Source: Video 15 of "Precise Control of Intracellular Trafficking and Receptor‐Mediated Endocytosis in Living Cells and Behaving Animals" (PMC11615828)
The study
The authors build a tool meant to link chosen vesicles or granules to the cytoskeleton on demand. One half of a dimerizing pair (FKBP) is fused to a marker of the target, the other half (FRB) to a cytoskeleton-binding protein; rapamycin brings FKBP and FRB together. They test what this does in living cells.

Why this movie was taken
It is part of the specificity tests. A COS7 cell expresses EMTB-CFP-FRB (on microtubules, not shown here), PCM1F2-mNeon-FKBP (green, centriolar satellite marker, carries FKBP) and Pex-mCh (red, peroxisome marker, no FKBP). Rapamycin is used at 100 nM; the moment of addition is not marked in the two frames seen. Top row: green channel; bottom row: red channel. Left: whole cell with boxed area; middle: enlarged box; right: tracked trajectories, apparently coloured by mean speed (no colour key seen). The clock runs from 0 to 180 s, about 2.5 s per frame. Scale bars 10 µm (left) and 5 µm (enlarged).

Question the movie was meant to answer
How do the distribution and movement of the FKBP-tagged and the untagged structures compare over the course of the rapamycin experiment?

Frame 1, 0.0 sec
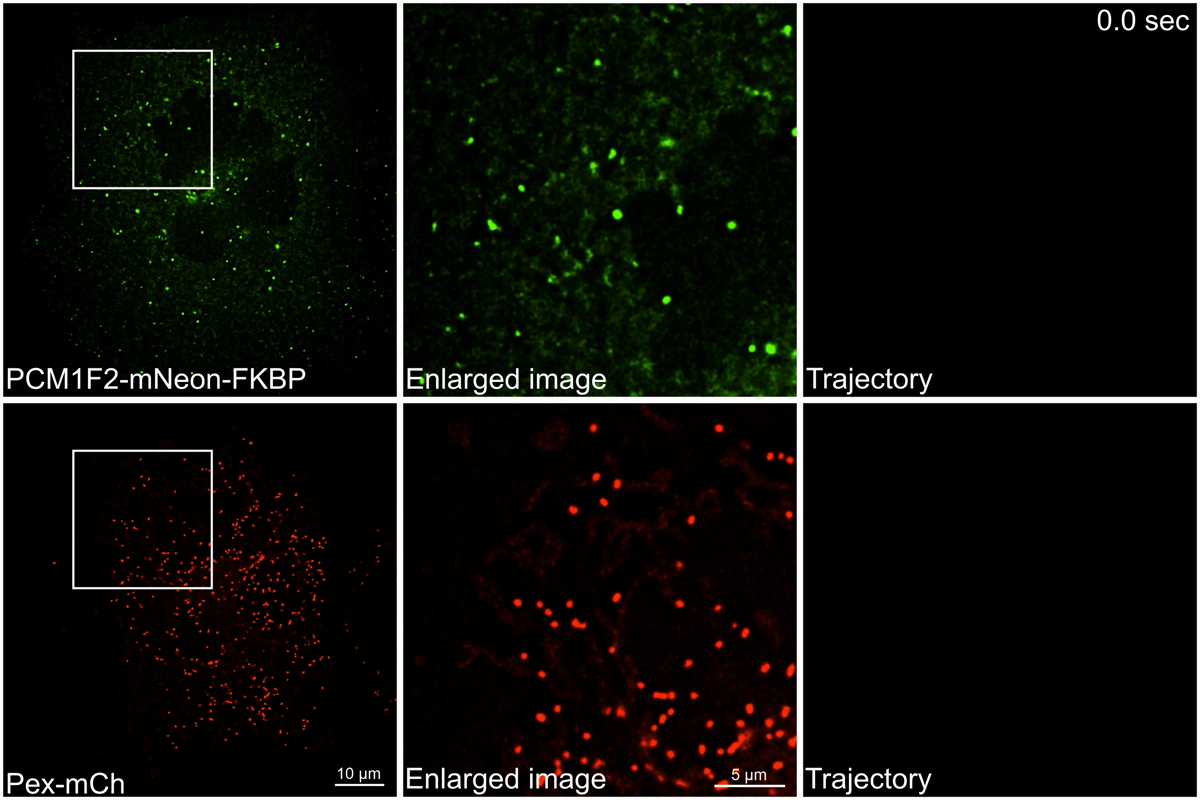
Two kinds of microtubule cargo share this COS7 cell. Centriolar satellites are membraneless granules scaffolded by PCM1. In other work, they move along microtubules, and dynein at least partly drives the inward movement that gathers them around the centrosome (PMC5219025); outward pulls are probably by kinesin. Peroxisomes are membrane-bound organelles that mostly jiggle in place, with a minority making long motor-driven runs. EMTB, the microtubule-binding domain of ensconsin, has no motor activity, so rapamycin should crosslink the FKBP-bearing satellites to the microtubule lattice as a tether, probably restraining them. Peroxisomes lack FKBP and so report whether the tether is selective or whether the drug, or EMTB on the shared tracks, disturbs traffic generally.

At 0 s, the satellites are discrete granules scattered through the cytoplasm, with a small cluster near the cell centre, between dark areas that are probably nucleus, marking the likely centrosome. The haze around them is probably PCM1F2 not assembled into bright granules. Peroxisomes stand apart as hundreds of separate puncta, dense centrally and sparse toward the boxed edge; the faint threads between them may be Pex-mCh mistargeted to mitochondria. No satellite alignment into microtubule-like filaments is evident. Motion cannot be judged yet, since the tracks are empty, and neither can whether rapamycin is already acting.

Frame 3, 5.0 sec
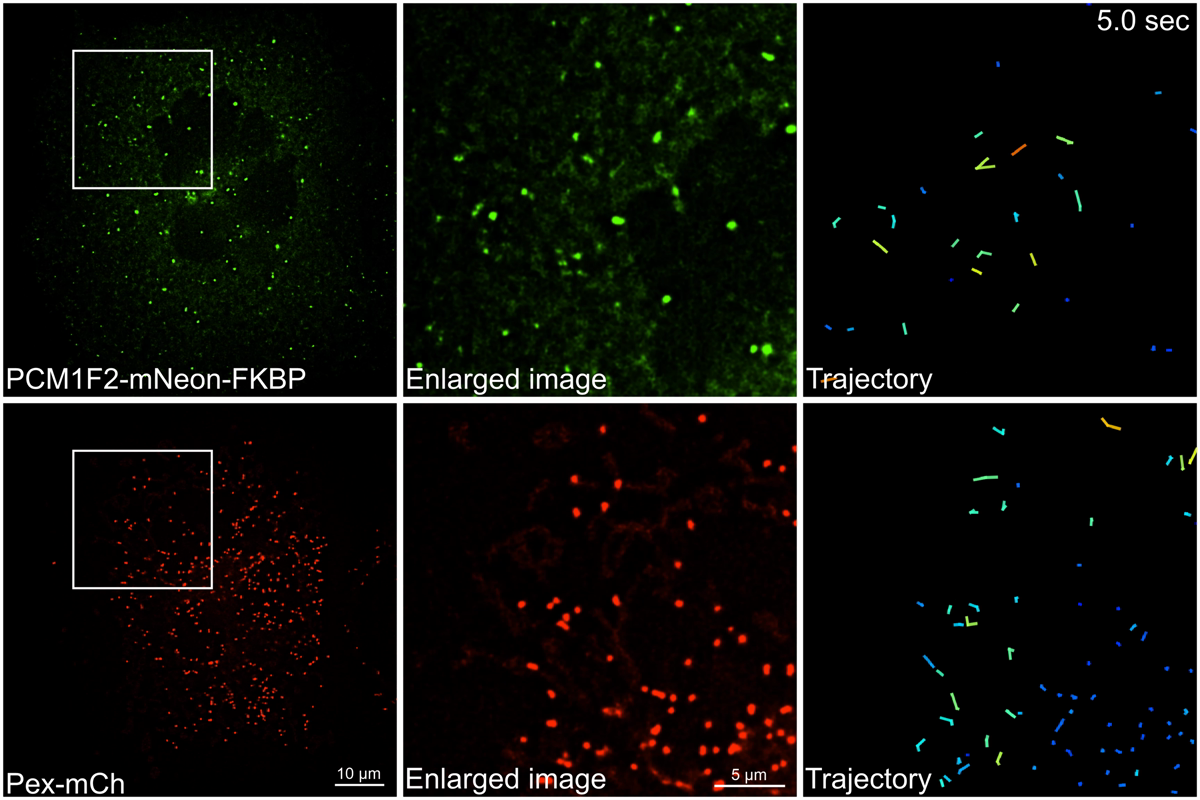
Both cargoes are moving, with no sign yet that the satellites are held to the microtubules. Many small satellites shift by a few tenths of a micrometre to roughly 1 µm per 2.5 s step. The fastest reach about 0.5 µm/s, which fits motor-driven transport, although one or two steps cannot separate a run from diffusion or mislinked spots. One track folds back sharply, perhaps a reversal between opposing motors. The larger, brighter satellites around the dark nuclear area barely move, possibly because they are bulkier or already anchored, so stillness alone will not prove tethering.

Peroxisomes differ by region: those in the crowded area toward the cell centre mostly jiggle in place, while the sparser peripheral ones take longer steps, some comparable to the satellites'. Neither population has redistributed. This looks like baseline traffic, so rapamycin is probably absent or has not yet recruited enough EMTB.

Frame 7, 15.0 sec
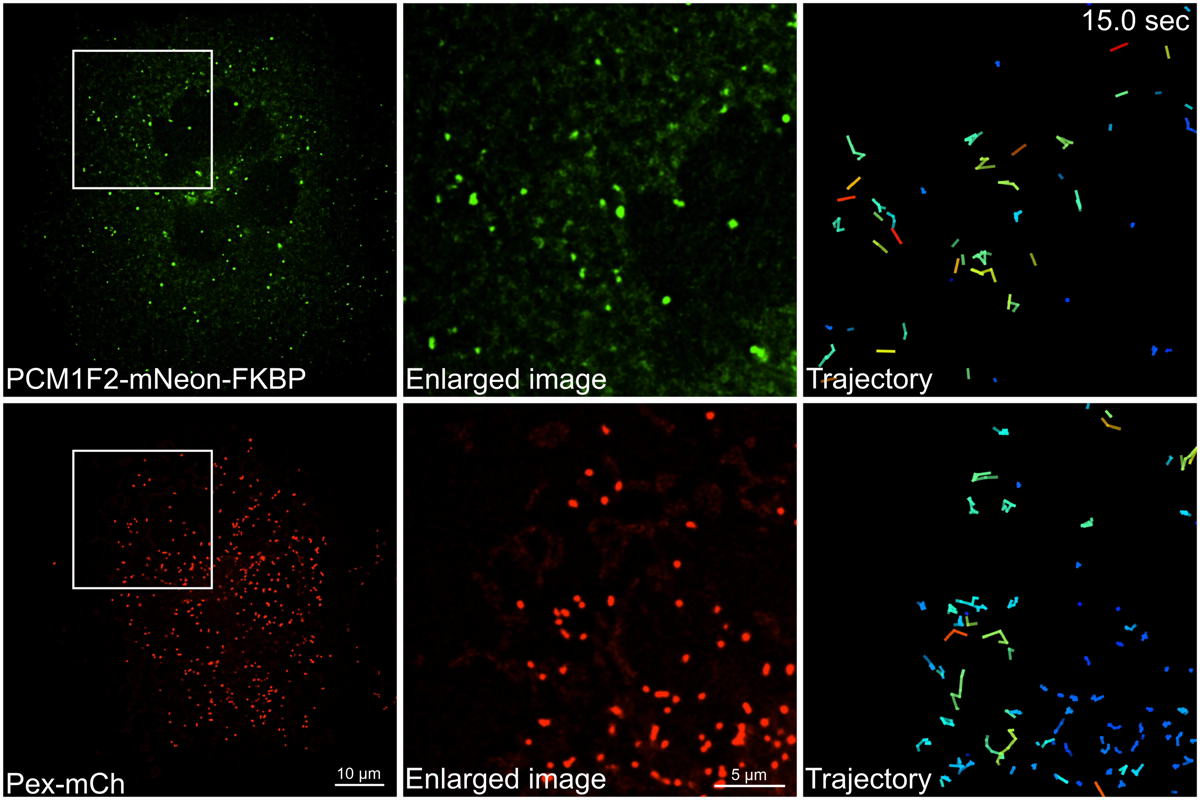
The satellites are still freely mobile, with no tether evident after 15 s. Small granules beside the nucleus change their arrangement at almost every 2.5 s step, and several that can be followed longer zigzag within 1 to 2 µm. This weakens my earlier motor-run reading: brief pulls by opposing motors would give this pattern, but so would diffusion in a stirred cytoplasm. Many fast tracks are single steps that never lengthen, so their speeds may include granules leaving focus or mislinked.

Two large satellites that had sat side by side meet between 10 and 12.5 s and are still joined at 15 s. They may be merging or merely touching. The other bulky granules near the nucleus stay nearly still.

Peroxisomes mostly jiggle among the same neighbours, most tightly in the crowded region, while a few peripheral ones cover about 2 to 3 µm, one along a curve. Neither population has redistributed.

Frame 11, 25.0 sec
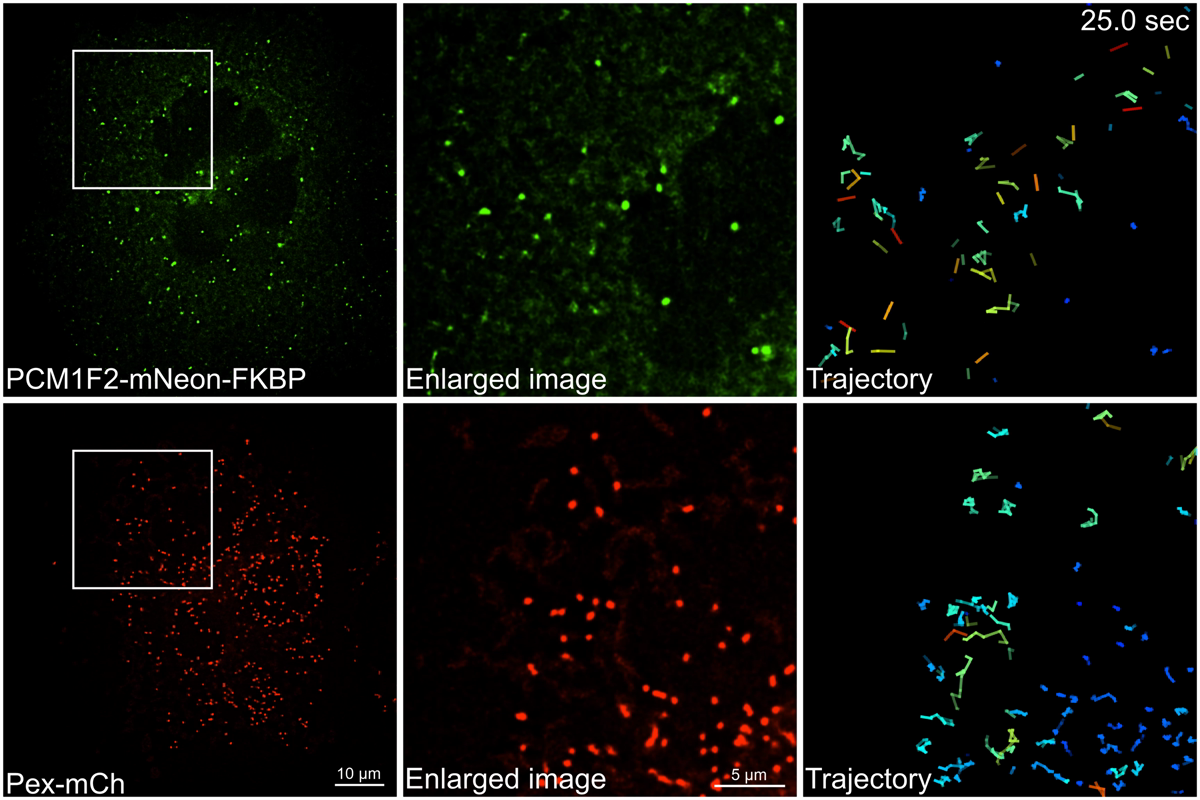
Rapamycin tethering is still not evident: the satellites keep both their scatter and their mobility. Most small ones near the nucleus change arrangement every 2.5 s, and new fast tracks remain only one or two steps long, so sustained motor transport is still unproven. At the nuclear edge, one granule barely moves until about 20 s, then shifts roughly 1 µm within one step. That fits a brief motor pull or release from a local obstacle.

By contrast, two bright satellites over the dark nuclear area hold position to within about 0.2 µm throughout. They were still from the start, so local confinement or bulk could explain this as well as a tether. A bulky pair toward the cell centre looks like one mass at 15 s but resolves into two spots by 17.5 s, favouring touching over fusion for such contacts.

Peroxisome tracks mostly thicken into local knots, consistent with confined jiggling, while a few peripheral paths lengthen to about 3 µm. The untagged cargo therefore also continues at its earlier pace.

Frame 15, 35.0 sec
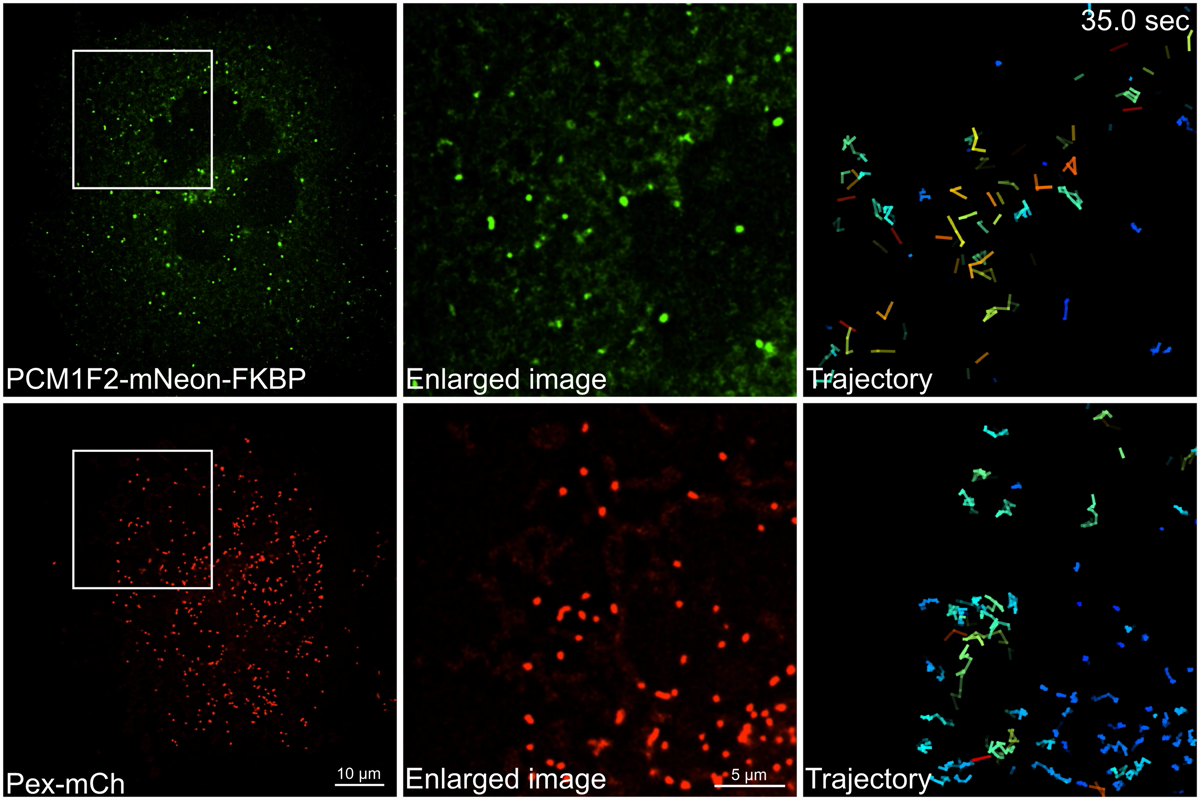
The satellites are still free to move, and one granule I had treated as held has now let go. Of the two bright satellites over the dark nuclear area, one stays put until 27.5 s. It then travels about 1.1 µm in the same direction over two steps, at roughly 0.2 to 0.3 µm/s, and stops again, while its neighbour drifts only about 0.3 µm. A brief motor pull fits this well, so its earlier stillness was a pause rather than permanent anchoring. A bulky satellite at the nuclear edge jumps about 1 µm by 27.5 s and works its way back by 35 s, which either opposing motors or loose confinement could produce.

Untagged peroxisomes mostly keep jiggling. One sparse peripheral peroxisome appears to run about 3 µm in 7.5 s, peaking near 0.6 µm/s, which suggests that the shared tracks still support transport. Neither cargo has redistributed, so effective tethering remains unproven.

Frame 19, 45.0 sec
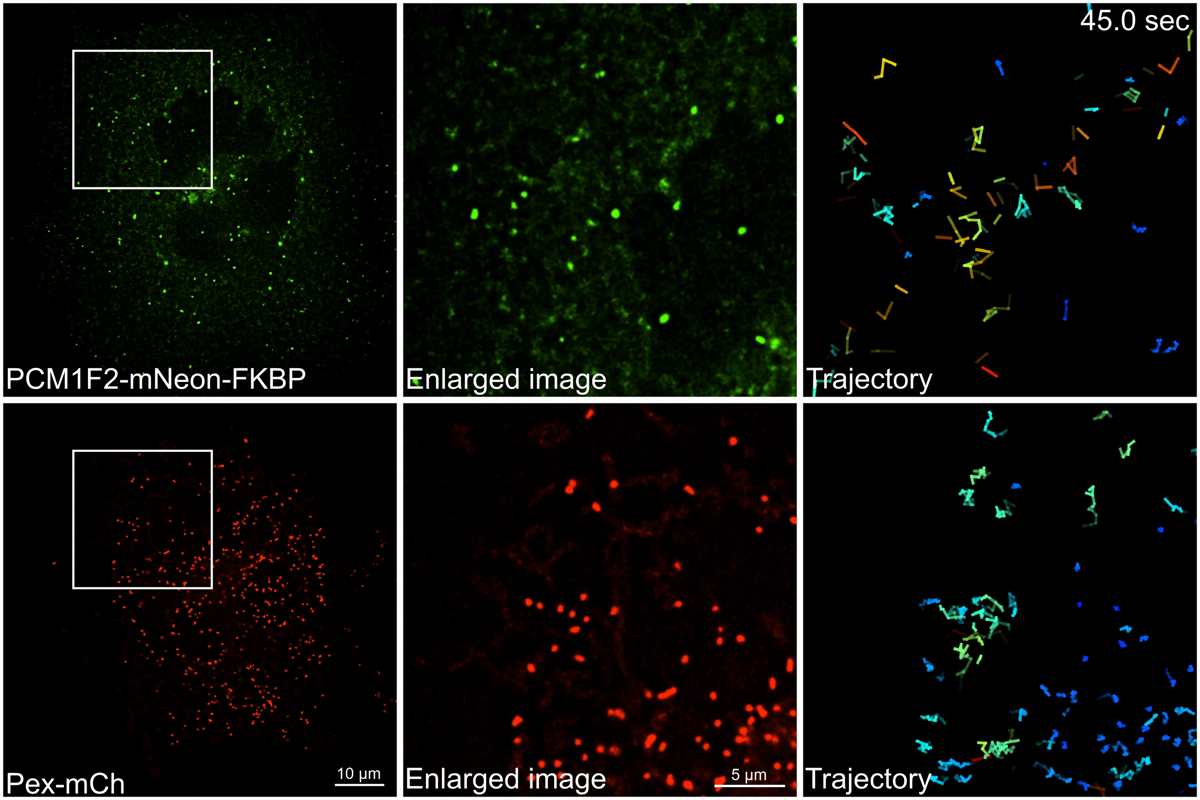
The satellites still move by stop and go, with no sign of a tether; nothing on screen shows that rapamycin has been added, so this is probably untreated behaviour. The bulky satellite at the nuclear edge barely moves until 40 s, then travels about 1.3 µm over two 2.5 s steps, fastest in the first (roughly 0.35 µm/s). Pause, move and slow again fits brief motor engagement better than steady diffusion. Another bulky satellite away from the nucleus also wanders about 1.3 µm. The lower satellite over the dark nuclear area, which moved earlier, now holds within about 0.1 µm, so its motility is intermittent and this renewed stillness need not be tethering.

The touching pair toward the cell centre separates into two granules by 37.5 s, while both stay close together. This again suggests reversible contact or overlap without fusion.

Untagged peroxisomes behave as before: the crowded ones jiggle locally, while two peripheral ones about 2 µm apart drift into apparent contact by 45 s. Neither cargo has redistributed, so there is no selective divergence between them yet.

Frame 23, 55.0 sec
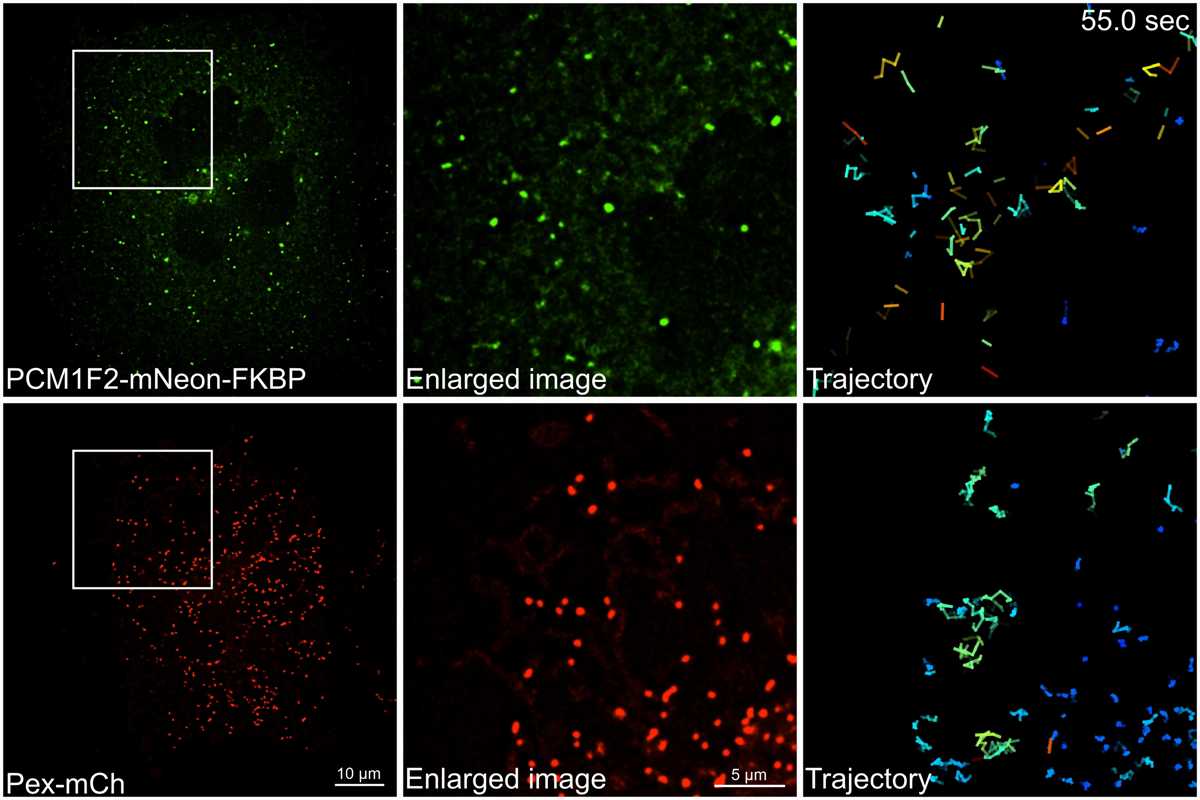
Both cargoes keep their scatter and their stop-and-go motion, and no rapamycin addition is marked, so this is probably baseline traffic. One small satellite between the cell edge and the nucleus travels about 1.7 µm almost straight inward between 50 and 55 s, at roughly 0.25 to 0.4 µm/s, which suggests dynein transport. By contrast, a satellite at the upper nuclear edge stays put until 47.5 s. It then appears to hop about 1.4 µm by 50 s (near 0.6 µm/s), return a similar distance by 52.5 s, and move back out about 0.9 µm. If this is the same granule throughout, opposing motors or loose confinement could explain it. A bulky satellite farther out also shifts about 1.4 µm, its track folded within roughly 2 µm. The two satellites over the dark nuclear area hold within about 0.3 µm, as they have before.

Two peripheral peroxisomes that touched at 45 s part, meet again by 50 s and separate by 55 s, so their contact is reversible. Another sparse peroxisome reverses with steps of about 1.3 and 1.6 µm. Untagged cargo can therefore match the satellites' larger steps, while crowded peroxisomes still jiggle; one fast new track among them may be a mislink.

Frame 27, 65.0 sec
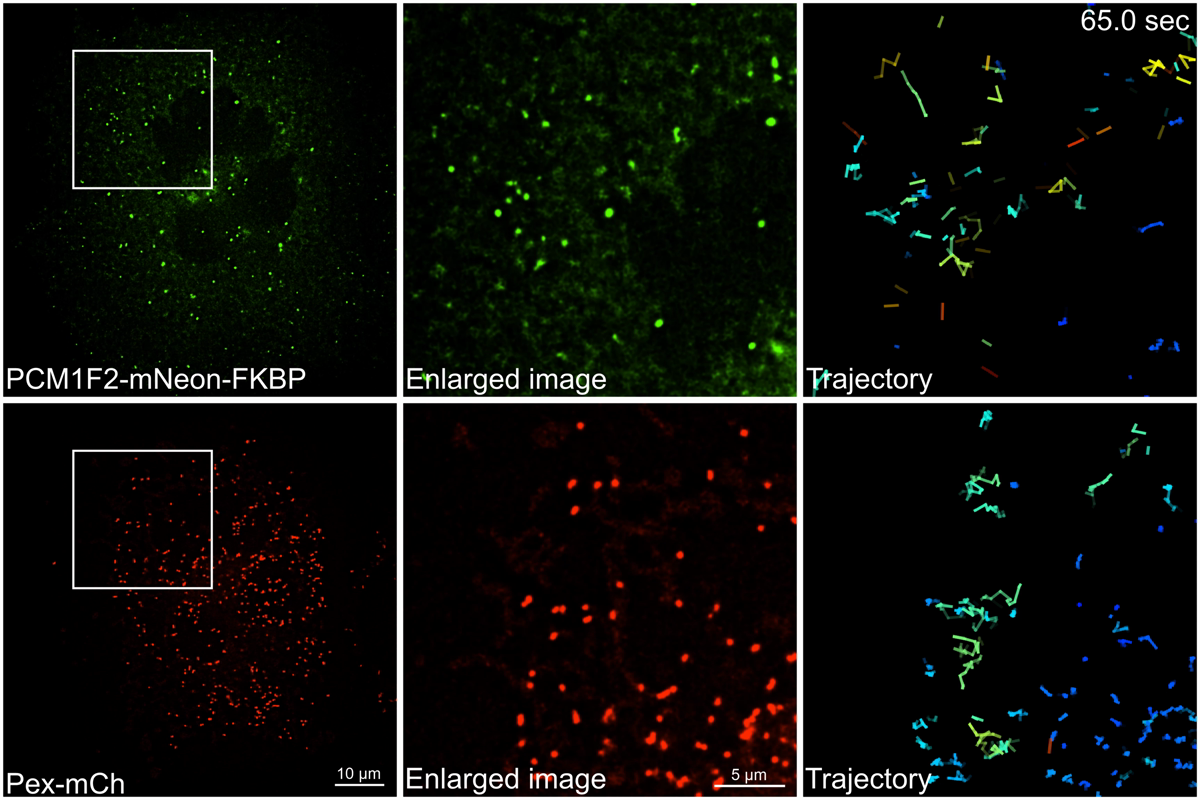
The satellites are still not held to the microtubules, and one now gives the clearest directed run so far. Between the cell edge and the nucleus, the satellite that had been heading inward pauses until 57.5 s, resumes along the same line at up to about 0.45 µm/s by 62.5 s, then stops, adding nearly 2 µm. With its earlier leg it has gone about 3.5 µm almost straight in 12.5 s. That fits minus-end-directed transport, probably by dynein, better than diffusion, although the microtubules are not shown and one run says little about the whole population.

The upper satellite over the dark nuclear area, previously still, also moves about 1.2 µm, mainly in two separated steps. Its lower neighbour creeps only about 0.4 µm, so whole-nucleus drift is unlikely and neither granule's earlier stillness required a lasting tether. At the upper nuclear edge, a bright satellite appears to shuttle 1 to 3 µm while becoming elongated, perhaps two granules in contact.

Untagged peroxisomes continue as before: crowded ones jiggle, and a few peripheral tracks lengthen. Selective restraint is still not apparent.

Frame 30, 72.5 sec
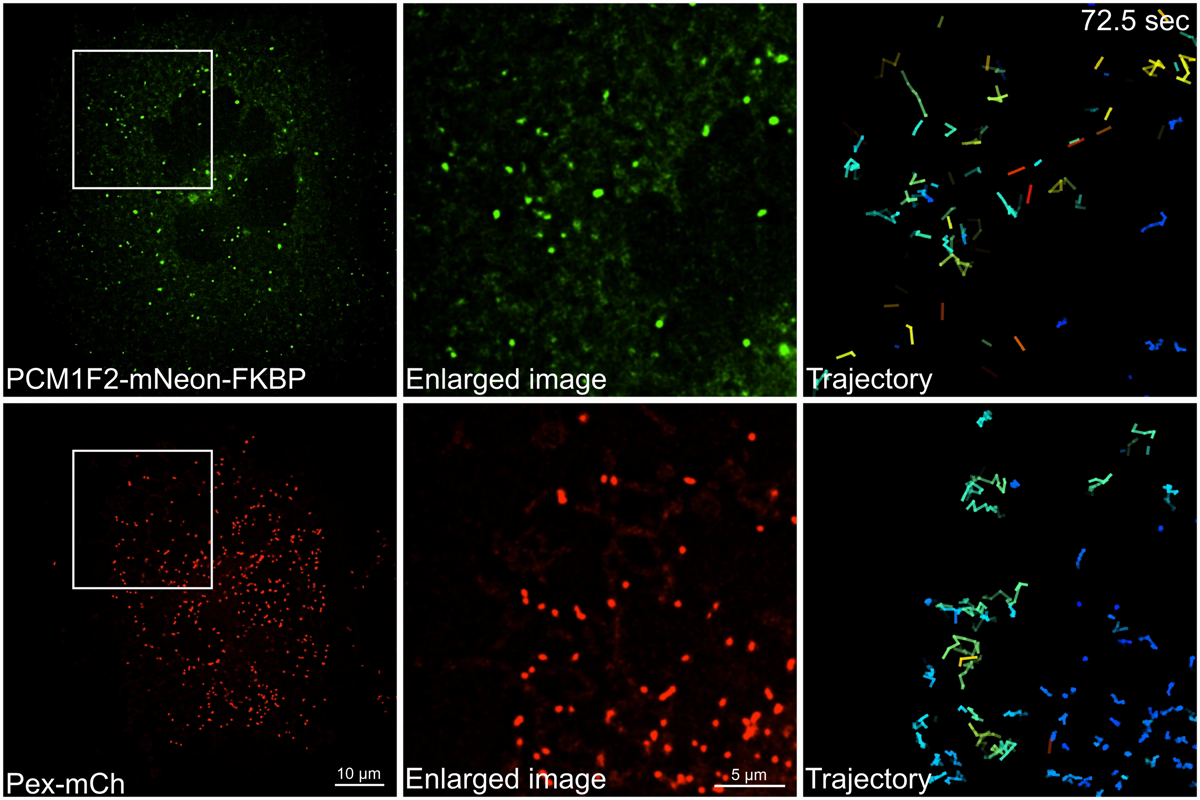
Satellites still move freely, and no rapamycin addition is marked. One of the bulkiest, beside the nucleus, stays put until 67.5 s, then travels about 1.6 µm away from the cell centre over two steps, at roughly 0.3 to 0.35 µm/s. Outward travel probably means a kinesin pull, although loose confinement could release it too. It looks elongated during the move, from contact with a smaller neighbour or from moving while being imaged. The satellite at the upper nuclear edge appears to shuttle again, about 2 µm and then part of the way back.

Over the dark nuclear area, the granule that set off earlier keeps creeping, another 0.8 µm, while its lower neighbour holds within about 0.2 µm. Their movements are therefore independent and their stillness temporary.

One untagged peripheral peroxisome drifts almost straight for about 1.5 µm at a steady 0.2 µm/s, and two others converge into contact. Crowded peroxisomes only jiggle. Neither cargo has redistributed, so no selective effect has appeared.

